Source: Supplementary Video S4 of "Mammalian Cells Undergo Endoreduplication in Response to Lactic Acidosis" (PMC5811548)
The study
The authors expose human cell lines in culture to acidic media, with or without added lactic acid, to mimic the low pH of solid tumours, and examine chromosome number and cell cycle progression.

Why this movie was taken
It follows cells through exposure to lactic acidosis and after return to control medium. The cells are DLD-1 human colorectal carcinoma cells carrying the FUCCI cell cycle reporter: nuclei are red in G1 (mCherry-hCdt1 30/120), yellow in S phase (both reporters) and green in G2/M (mAG-hGeminin 1/110). Fluorescence is overlaid on phase contrast (grey). Single panel, 20× lens, images acquired every 5 min. The clock is in hh:mm, from 00:00 to 94:10. The label at top right gives the medium: lactic acid pH 6.4 at the start, control pH 7.4 after the change at about 23:50. A white arrowhead in the first frame marks a cell to follow. No scale bar is seen in the first and last frames.

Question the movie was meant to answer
How do cells progress through the cell cycle during lactic acidosis, and what do they do after the medium is changed back to control?

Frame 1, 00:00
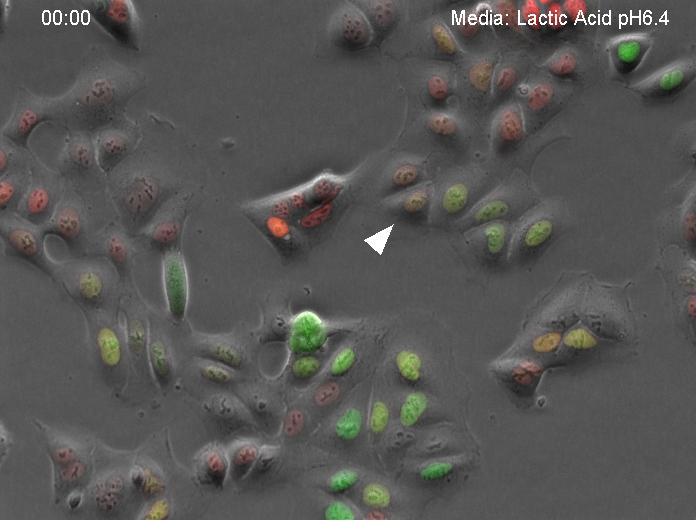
These are DLD-1 colorectal carcinoma cells, an epithelial line growing in loose islands on the dish, and their FUCCI reporters turn the cell cycle's own protein destruction into a readout. In a normal cycle, the hCdt1 fragment accumulates in G1 and is degraded once replication is under way. The hGeminin fragment builds up from S phase and is destroyed by APC/C late in mitosis, so both overlap around S phase.

The medium holds lactic acid at pH 6.4, and proton-linked lactate transporters probably carry some of that acid load into the cells. The experiment asks whether cells can still replicate, enter mitosis and divide, and what changes when pH returns to 7.4.

At this point the population is asynchronous. Many nuclei carry hCdt1 alone (G1), others carry both reporters (S), and a sizeable group is dominated by hGeminin (G2/M). A few have almost no signal, which would fit very early G1. Two cells have hGeminin throughout the body rather than in a nucleus, one large, refractile and rounded and one still spindle-shaped. Both are probably in mitosis with the nuclear envelope gone, though one frame cannot show whether they are progressing or stalled. The arrowhead cell is flat and weakly double-labelled, probably near S-phase entry. Most cells remain well spread, so acidity has not caused widespread detachment.

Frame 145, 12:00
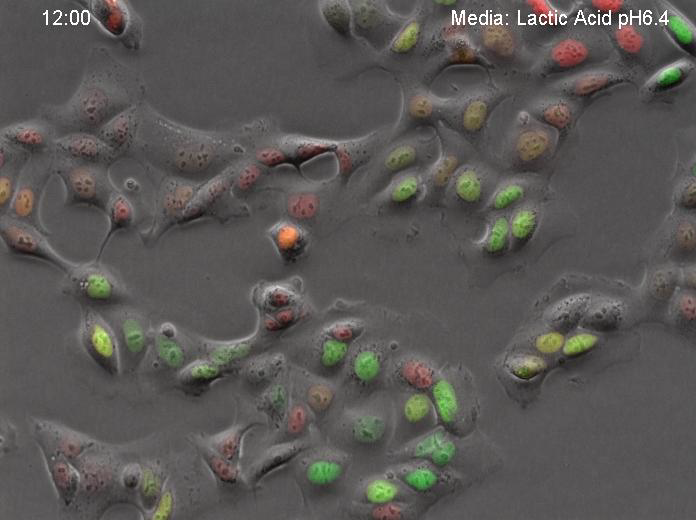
Acidity has not stopped replication or mitotic exit, but the divisions look faulty. The rounded hGeminin cell cleaves into two from about 00:40 as its hGeminin fades. By 02:00 one product has a single small hCdt1 nucleus and the other holds about three, so it probably segregated its chromosomes multipolarly and failed part of cytokinesis. The spindle-shaped hGeminin cell rounds by 00:30, loses the reporter by 02:00, blebs and settles against a neighbour without clear daughters. The arrowhead cell advances: its hGeminin roughly triples while hCdt1 changes little, so it has probably passed through much of S phase.

Many cells now seem held before mitosis, keeping hGeminin for hours without rounding up. One double-labelled cell in the lower island took another route. Between about 04:00 and 10:00 it gradually lost hGeminin and returned to hCdt1 alone, with a single large nucleus and no rounding or daughters. This suggests a G2 cell skipping mitosis, probably through early APC/C activation, which would leave a tetraploid, G1-like cell.

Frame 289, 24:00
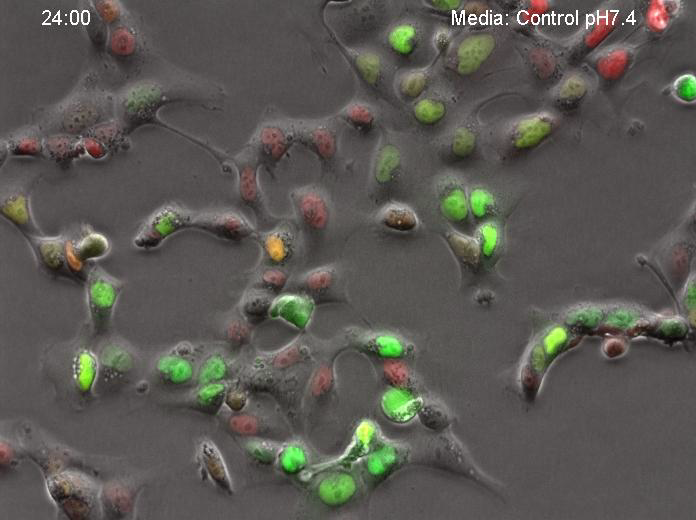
Lactic acidosis is holding cells in G2, and some leave it without dividing, including the arrowhead cell. That cell has joined the five-cell hGeminin cluster. From about 20:00 it and one clustermate steadily lose hGeminin, leaving hCdt1 alone in one undivided nucleus each, with no rounding into mitosis and no daughters. All five cells are still there at 24:00, so mitosis skipping and doubled genomes are likely, although DNA content is not measured.

Mitotic entry is not fully blocked. A cell at the right releases hGeminin at about 20:00, rounds and writhes for hours, losing the reporter only around 23:30. A central cell releases hGeminin by 22:40 and contracts, and it still holds the reporter at 24:00. Both are slow, which suggests that acidity also hampers mitosis itself.

Other cells fail. At the lower island's edge, an hGeminin cell becomes granular and shrivels between 16:00 and 18:00. A weakly labelled neighbour then collapses, opening a gap by 19:00. Both are probably dying.

Control medium has been present for only about ten minutes. hGeminin brightens sharply within one ten-minute step, and the strongly hCdt1-positive cell now appears double-labelled. That is very fast for new protein, so recovering intracellular pH acting on mAG is likelier than S-phase entry.

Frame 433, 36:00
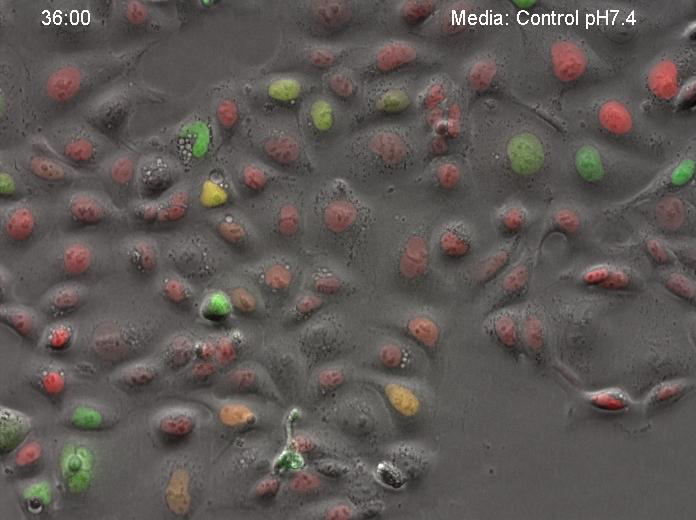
Return to pH 7.4 has released much of the G2 hold, and a wave of mitoses follows. Flat hGeminin cells round up from about 26:00, then lose hGeminin and respread with hCdt1 nuclei. The three cells of the tight cluster that still held hGeminin do so one after another between 27:20 and 30:30. By 36:00 about four in five labelled nuclei are dominated by hCdt1. Restored pH probably lets CDK1 activation proceed, though the movie does not show this.

Cells that skipped mitosis do not divide now. The arrowhead cell contracts just after the change, flattens by 25:00 and stays a single hCdt1 nucleus, as does its clustermate. A neighbour above them loses hGeminin between about 24:30 and 27:00 while flat, so some skipping finishes even in control medium.

Some divisions look faulty: several groups of small, crowded hCdt1 nuclei appear after rounding, consistent with multipolar mitosis or failed cytokinesis. The central cell that entered mitosis in acid loses hGeminin only by 27:00, about four hours after releasing it, and stays a contracted, blebbing body. By 33:00 it has become two small hCdt1 cells, so even this slow mitosis was survivable.

A shrivelled remnant at the bottom keeps hGeminin and is probably dying, while a vacuolated hGeminin cell in the upper left never visibly divides. Survivors spread and largely merge the islands. A few hCdt1 nuclei gain hGeminin, so new S-phase entry has probably begun.

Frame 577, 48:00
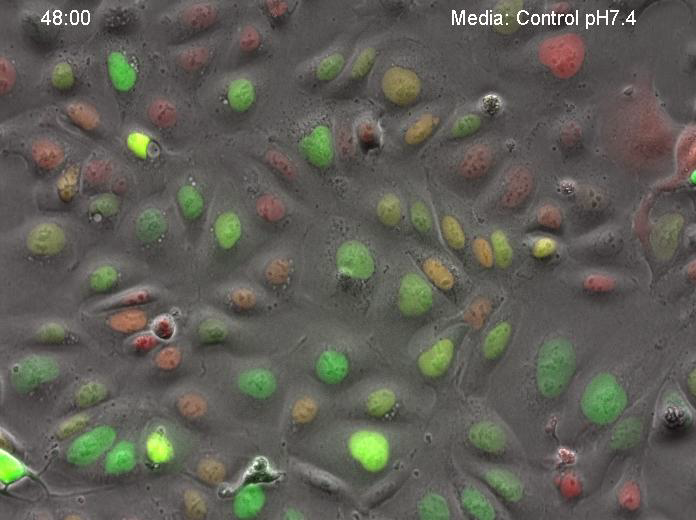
Having divided or slipped back into G1, the cells now move together into a new round of replication. From about 38:00, nucleus after nucleus adds hGeminin and then dims hCdt1, and by 48:00 S- and G2-type nuclei are the majority. The release evidently left them partly synchronised.

The cells that skipped mitosis join in. The arrowhead nucleus gains hGeminin from about 39:00 and is hGeminin-dominated by 48:00, its area nearly doubled since 28:00; its skipped clustermate and the neighbour above follow the same course. These probable tetraploids are therefore replicating again without having divided. DLD-1 carries mutant p53, which could weaken a G1 block. Others hold back, including a large, strongly hCdt1-positive nucleus.

Mitoses are now few. A large hGeminin nucleus in the upper right disperses at 40:20, and within an hour the cell makes two hCdt1 daughters that respread with large nuclei. A contracted hGeminin cell keeps its reporter confined until about 40:20, then rounds and splits by 41:20 into two small hCdt1 cells, at least one still rounded and blebbing. A multilobed hGeminin cell instead contracts with reporter filling its body, suggesting failed mitosis or death. At the right edge, two huge hCdt1-only nuclei let their reporter spread within half an hour of each other from 47:30. Nuclear envelope breakdown is likelier than two chance ruptures, though no hGeminin is seen. Meanwhile, spreading survivors close the lower gap.

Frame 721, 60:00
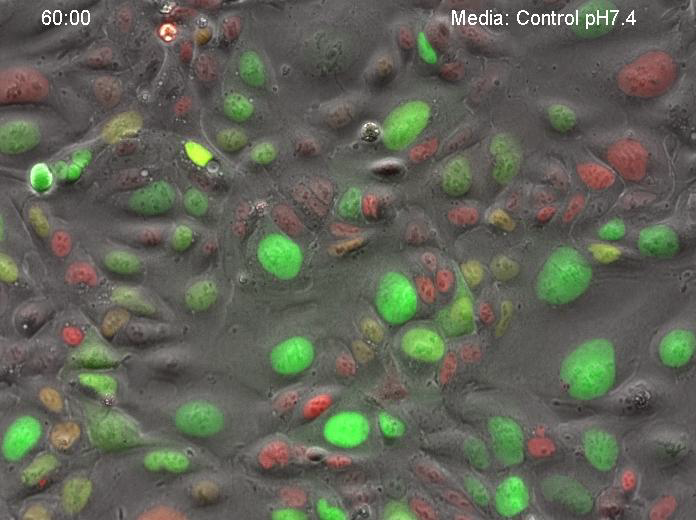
A second wave of divisions is under way, about 24 h after the first, so the recovering cells can complete another cycle. Cell after cell lets hGeminin spread through its body, often while still angular and fairly flat, which suggests nuclear envelope breakdown. Small hCdt1 nuclei, many paired, then appear. Several such cells are present at 60:00. One central pair, seen by 54:00, is already double-labelled, so G1 lasted only about six hours.

The large-nucleus cells are slower and divide badly. The skipped neighbour of the arrowhead cell is the first clear case: it releases hGeminin at 55:40, rounds, loses the reporter by 57:00 and blebs. By 58:00 several hCdt1 nuclei are packed together in what looks like one cell, as expected if a doubled set of centrosomes gives a multipolar mitosis with failed cytokinesis. In other tetraploid cells, defective p53 makes multipolar mitosis more frequent (PMC3208627). The arrowhead cell and other giants remain hGeminin-positive for the full 12 h, growing or brightening without dividing, so they may replicate slowly or stall in G2. A huge hCdt1 nucleus near the top stays G1-like.

At the right edge, one of the cells with spread hCdt1 rounds and splits by 48:50 into two bright hCdt1 bodies, a division with no visible hGeminin. The vacuolated cell still has not divided. At the left edge, rounded and lobed hGeminin bodies suggest faulty mitosis or death, and a shrunken, refractile hCdt1 cell is probably dying.

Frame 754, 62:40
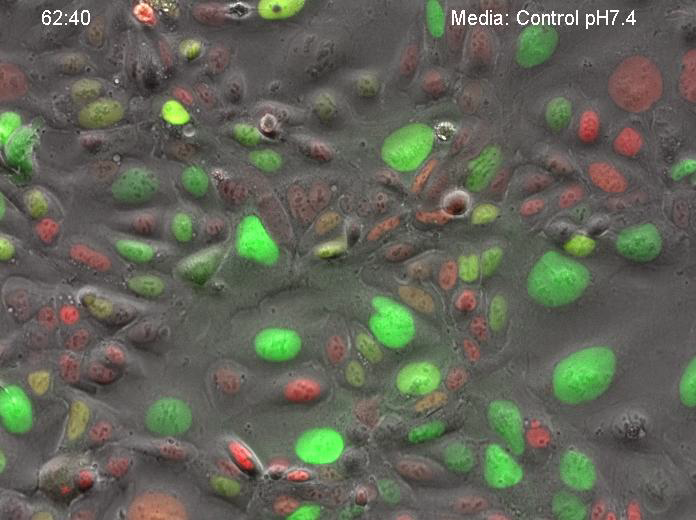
The second mitotic wave continues in normal-sized cells, and mitotic exit is quick. A small hGeminin cell beside a giant one is still flat at 61:20. By 61:50 it is rounded with reporter throughout its body, and by 62:20 two unlabelled cells replace it, as expected once APC/C destroys hGeminin. The diffuse hGeminin cells in the lower left also give way to clustered cells with small hCdt1 nuclei.

The flat giants, including the arrowhead cell and its skipped clustermate, still keep hGeminin without rounding, which fits a G2 delay or slow replication. The clustermate's nucleus becomes indented, perhaps pressed by crowded neighbours. A small central pair gains hGeminin, so S phase advances there.

An hCdt1-only cell in the upper right lets its reporter spread, contracts, and splits by 61:30 into two bright hCdt1 bodies. Like the right-edge cell earlier, it apparently divided with no visible hGeminin and without having lost hCdt1. Loss of the hGeminin reporter alone would explain only half of that, so hCdt1 turnover may also fail in these cells, and hCdt1 alone does not prove G1. At the left edge, a rounded hGeminin cell turns ragged, probably dying.

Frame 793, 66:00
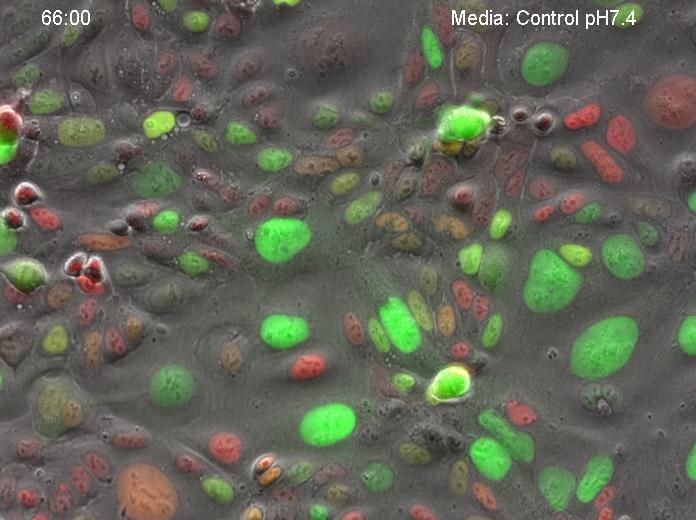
More giant cells are now entering mitosis, so a permanent G2 stall does not fit all of them; slow replication or a long G2 does. A large-nucleus cell right of centre lets hGeminin escape its nucleus from about 63:20, suggesting nuclear envelope breakdown. It contracts through an angular, then spindle-like form and rounds up only by 65:30. By 66:00 it is still full of hGeminin, so APC/C has not yet cleared it. A giant in the upper centre follows at about 65:20 and is nearly rounded by 66:00. Other giants remain flat, including the arrowhead cell and its skipped clustermate.

Normal-sized cells move faster: in the upper right, one with diffuse hGeminin at 65:00 has become two small, rounded, weakly hCdt1-positive cells by 66:00. The giant's slower passage probably reflects difficulty organising extra chromosomes or centrosomes, with the spindle checkpoint delaying exit.

On the left, a rounded double-labelled cell becomes dumbbell-shaped and then apparently three hCdt1-positive lobes, possibly a multipolar division.

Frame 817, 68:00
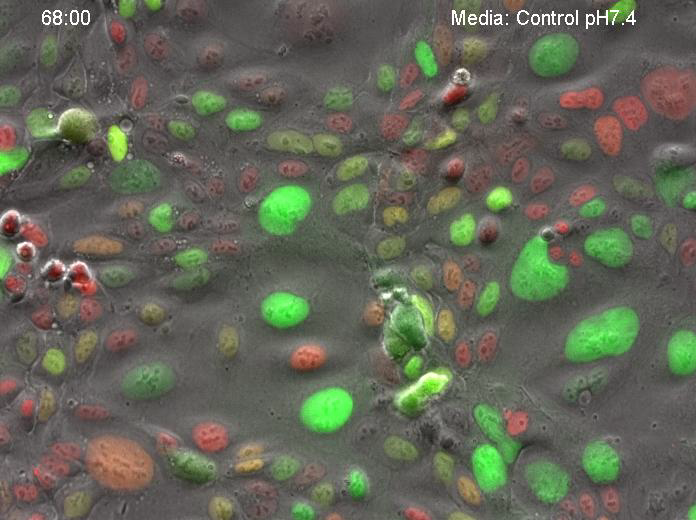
The giants are reaching different ends of mitosis. The upper-centre giant loses hGeminin between 66:40 and 67:20 as hCdt1 rises, so APC/C probably fired. It breaks into ragged, unequal lobes, suggesting disordered division, but one contracted hCdt1-positive body is already flattening by 68:00, so at least part of it seems to survive; the refractile ball beside it is debris that lay there before. The first giant to round bends and stretches repeatedly, perhaps attempting cleavage, yet still retains hGeminin after more than two hours. The third, above it, is the arrowhead cell's clustermate that skipped mitosis under acid. It releases hGeminin from its nucleus by 66:40, contracts, then dims and becomes creased and blebbed by 68:00. APC/C could be destroying the reporter, but leakage from a dying cell would look similar.

Smaller cells are quicker. Two with diffuse hGeminin at 66:20 are hCdt1-positive products within an hour. One leaves about three small fragments, possibly a multipolar division; as it rounded against a giant, that giant's nucleus became notched, so mechanical pressure from neighbours can deform these large nuclei. Other giants remain flat, while an upper-left double-labelled cell rounds with reporter throughout its body.

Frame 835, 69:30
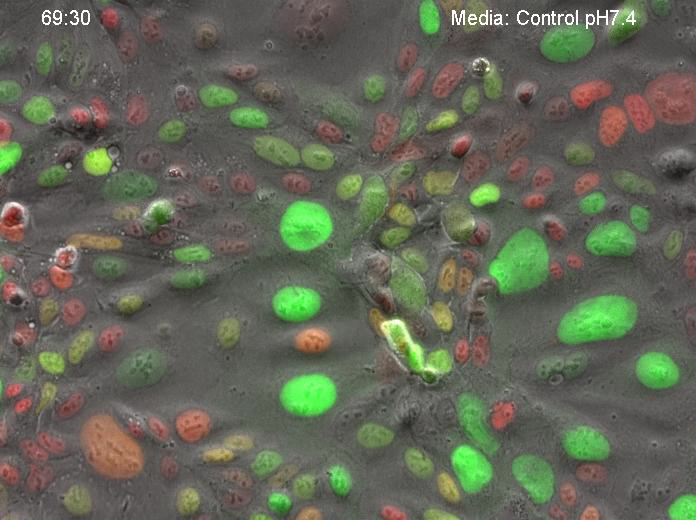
The third giant has left mitosis alive, so I now favour APC/C-driven destruction over the leakage from a dying cell I offered earlier. Its remaining hGeminin fades by 68:30, and the creased body stretches and flattens. By 69:30 thin, spread cytoplasm with several small, weakly hCdt1-positive nuclei lies there, consistent with a multipolar or incomplete division, although crowding obscures which nuclei are its own. The first giant to round still bends and stretches with bright hGeminin, about six hours after nuclear envelope breakdown. APC/C has evidently not cleared the reporter, probably because the spindle checkpoint remains on.

Normal-sized cells contrast sharply. One beside the notched giant has diffuse hGeminin at 69:00, rounds by 69:20 and becomes two nearly unlabelled bodies by 69:30. Several neighbours are now in mitosis. The upper-left rounded cell loses hGeminin, blebs, then respreads with small hCdt1 nuclei.

The giant's notch relaxes as the neighbouring fragments move off, supporting mechanical pressure. Other giants remain hGeminin-positive and flat.

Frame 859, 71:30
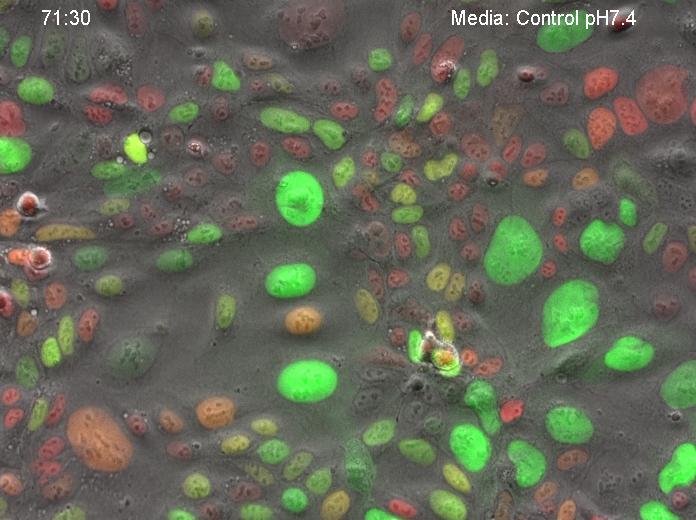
The first giant to round finally leaves its long mitosis, about seven hours after its nuclear envelope appeared to break down, but it seems to come apart. Its hGeminin dims from about 69:50, so APC/C has probably become active through spindle checkpoint satisfaction or slippage. By 70:30 the body splits into lobes, some then showing hCdt1, and by 71:30 only small, refractile, blebbing pieces are evident. That suggests a failed multipolar cleavage followed by death, although surviving fragments could be hidden by crowding. Two adjacent hGeminin nuclei now stand clear, so part of the bright signal I assigned to the giant was theirs.

Normal-sized cells still divide promptly. One to the upper right of this group releases nuclear hGeminin by 70:30, rounds, and has lost it by 71:10, leaving small hCdt1-positive bodies. The three diffuse hGeminin cells nearby likewise give way to small hCdt1 nuclei, while an older central pair gains hGeminin, entering S phase.

The notched giant's nucleus is now smooth, further supporting reversible compression. Most other giants remain flat and hGeminin-positive.

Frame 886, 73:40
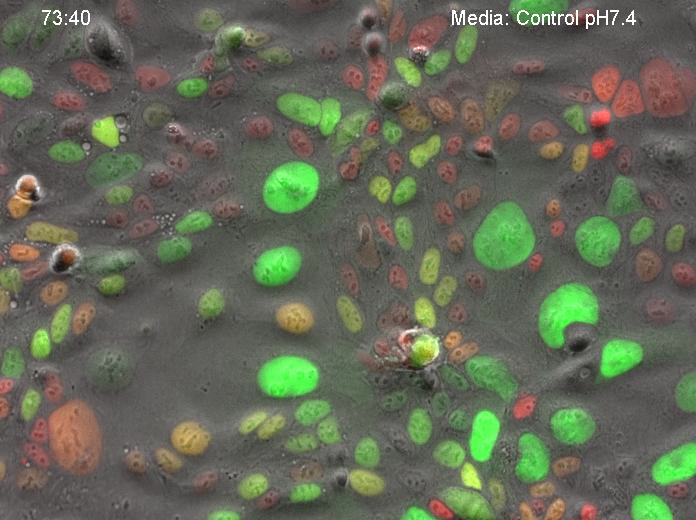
The crowded layer keeps dividing, and another giant shows how mitotic neighbours deform interphase nuclei. A dark, nearly unlabelled cell contracts against the large hGeminin nucleus on the right. The nucleus becomes a crescent from 72:20, and the dark cell breaks into lobes by 73:20, probably dividing after hGeminin destruction. The giant stays flat, so its notch again indicates compression rather than cell cycle state.

At the top, a cell with diffuse hGeminin at 72:40 rounds up and becomes two nearly unlabelled bodies by 73:40. In the upper right, an hCdt1-only nucleus releases its reporter at about 72:00; the cell rounds and leaves two bright hCdt1 bodies by 73:20. This further division of the same kind strengthens the case for cells lacking usable hGeminin signal.

Beside the fragmented giant, two hGeminin nuclei give way to diffuse, rounded lobes from about 72:40, suggesting mitotic entry. One lobe then loses hGeminin, though debris obscures the products. Meanwhile, two larger hCdt1-rich nuclei gain hGeminin, probably entering S phase.

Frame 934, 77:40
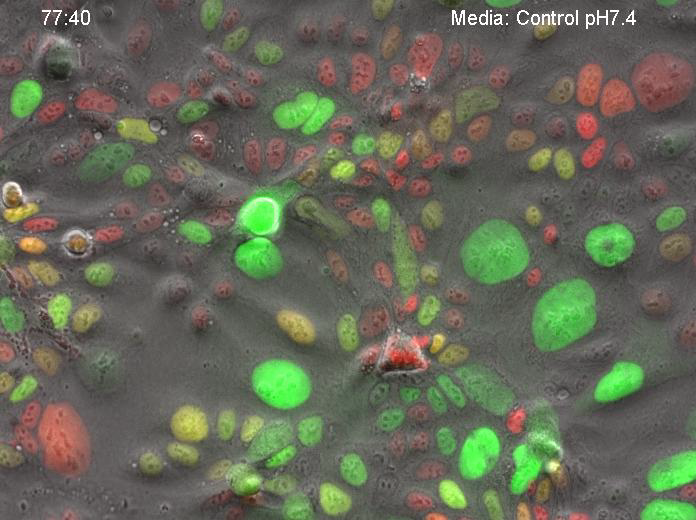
Two more giants enter mitosis, and one of them is the arrowhead cell. It skipped mitosis under acid, began replicating again around 40:00 and then held hGeminin in one flat nucleus, whose area grew about fourfold from 28:00 to 76:00. It releases hGeminin at 76:40-76:50, draws into a lens-shaped body by 77:00 and is tightly rounded at 77:40, still trailing an attachment. About 77 h after it was first marked, this is its first visible mitosis, so slow or repeated replication and a long G2 explain it better than permanent arrest. In the lower right, a large flat nucleus gives way by 75:40 to hGeminin throughout a contracting body. The cell then turns irregular and dims by 77:40, perhaps as APC/C activates, though death is possible.

Two normal-sized cells nearby divide promptly: one loses diffuse hGeminin by 75:40, and the other goes from diffuse reporter to two weakly hCdt1-positive bodies between 75:40 and 77:00. Beside the fragmented giant, the remaining hGeminin lobe has become hCdt1-positive by 74:20, supporting mitotic exit, but its products stay clumped and refractile.

The crescent nucleus has largely smoothed by 75:20, as the dividing neighbour moves away and flattens, supporting reversible compression. Several hCdt1-rich nuclei gain hGeminin, while the largest ones remain G1-like.

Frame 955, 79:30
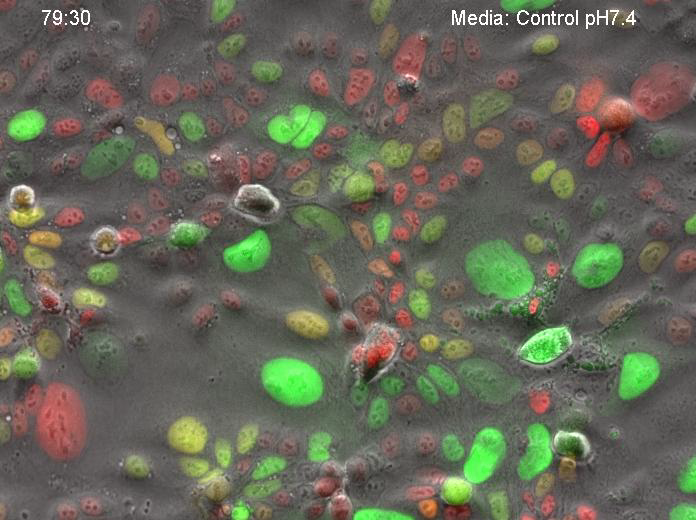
The arrowhead giant leaves mitosis badly. Its hGeminin disappears between 78:30 and 78:50, about two hours after release, unlike the first giant's roughly seven-hour delay. APC/C may have fired, but the cell does not cleave: a compact, refractile body with no clear hCdt1 remains at 79:30, so death or lysis at exit is at least as likely. The cell's mitosis skipping under acid has thus led to replication and a failed mitosis.

Another giant enters what looks like mitosis, but damages itself doing so. Right of centre, its nucleus is intact at 78:20. By 78:40 hGeminin fills an irregular, contracting shape, suggesting nuclear envelope breakdown, and by 79:00 most of the cell is a bright, lens-shaped body. Its widely spread cytoplasm apparently fails to retract fully: an hGeminin-filled piece stays by a small hCdt1 nucleus and breaks into beads by 79:30, with more beads opposite. Death triggered by nuclear rupture could look similar.

The lower-right giant, dimmed and irregular at 77:40, rounds up by 78:20 and remains compact, its fate undecided. In the upper right, another hCdt1-only cell releases its reporter by 79:00 and rounds up. In the lower centre, a rounded, normal-sized hGeminin cell gives way to several hCdt1-positive bodies within about 20 minutes.

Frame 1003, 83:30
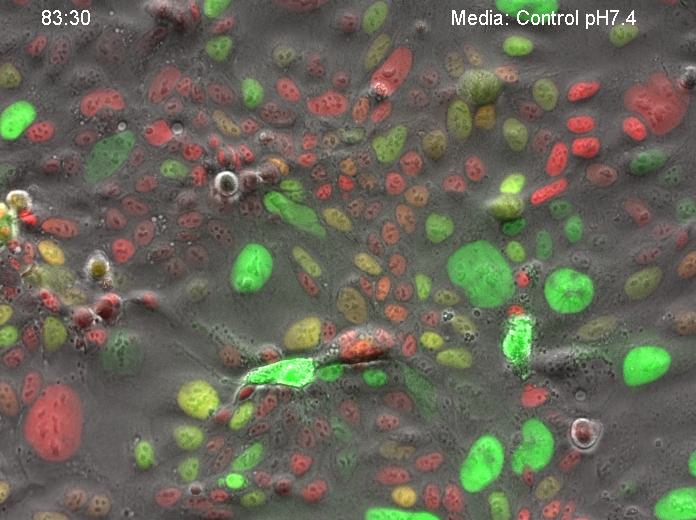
Giants keep diverging. In the upper centre, the tightly packed hGeminin nuclei stay flat until 80:20, then give way by 80:30 to one body full of reporter, suggesting a multinucleate or lobed-nucleus giant entering mitosis as a unit. It loses hGeminin at about 81:50, probably through APC/C, and small, scattered hCdt1 nuclei occupy the region, consistent with multipolar division. The lower-central giant releases hGeminin at 82:20 and is still drawn out and angular at 83:30.

One giant takes no mitotic route at all. A flat, weakly labelled giant near the beaded one loses most of its hGeminin steadily between about 78:00 and 83:00, without rounding or spreading the reporter. That suggests mitosis skipping again, now long after return to control medium, though fading health is possible.

The beaded giant remains compact, granular and hGeminin-bright about five hours after release: prolonged arrest or dying. The arrowhead giant shrinks to a small refractile remnant near hCdt1 nuclei, so it has probably died, and the lower-right one becomes a shrunken, weakly hCdt1-positive sphere, probably a failed exit.

The clump beside the earlier fragmented giant now broadens around several hCdt1 nuclei, so I may have overstated death there. Meanwhile, a normal-sized central cell rounds and divides within about 80 minutes. The upper-right hCdt1-only cell splits by 80:20, a similar neighbour does so by 81:00, and their products respread.

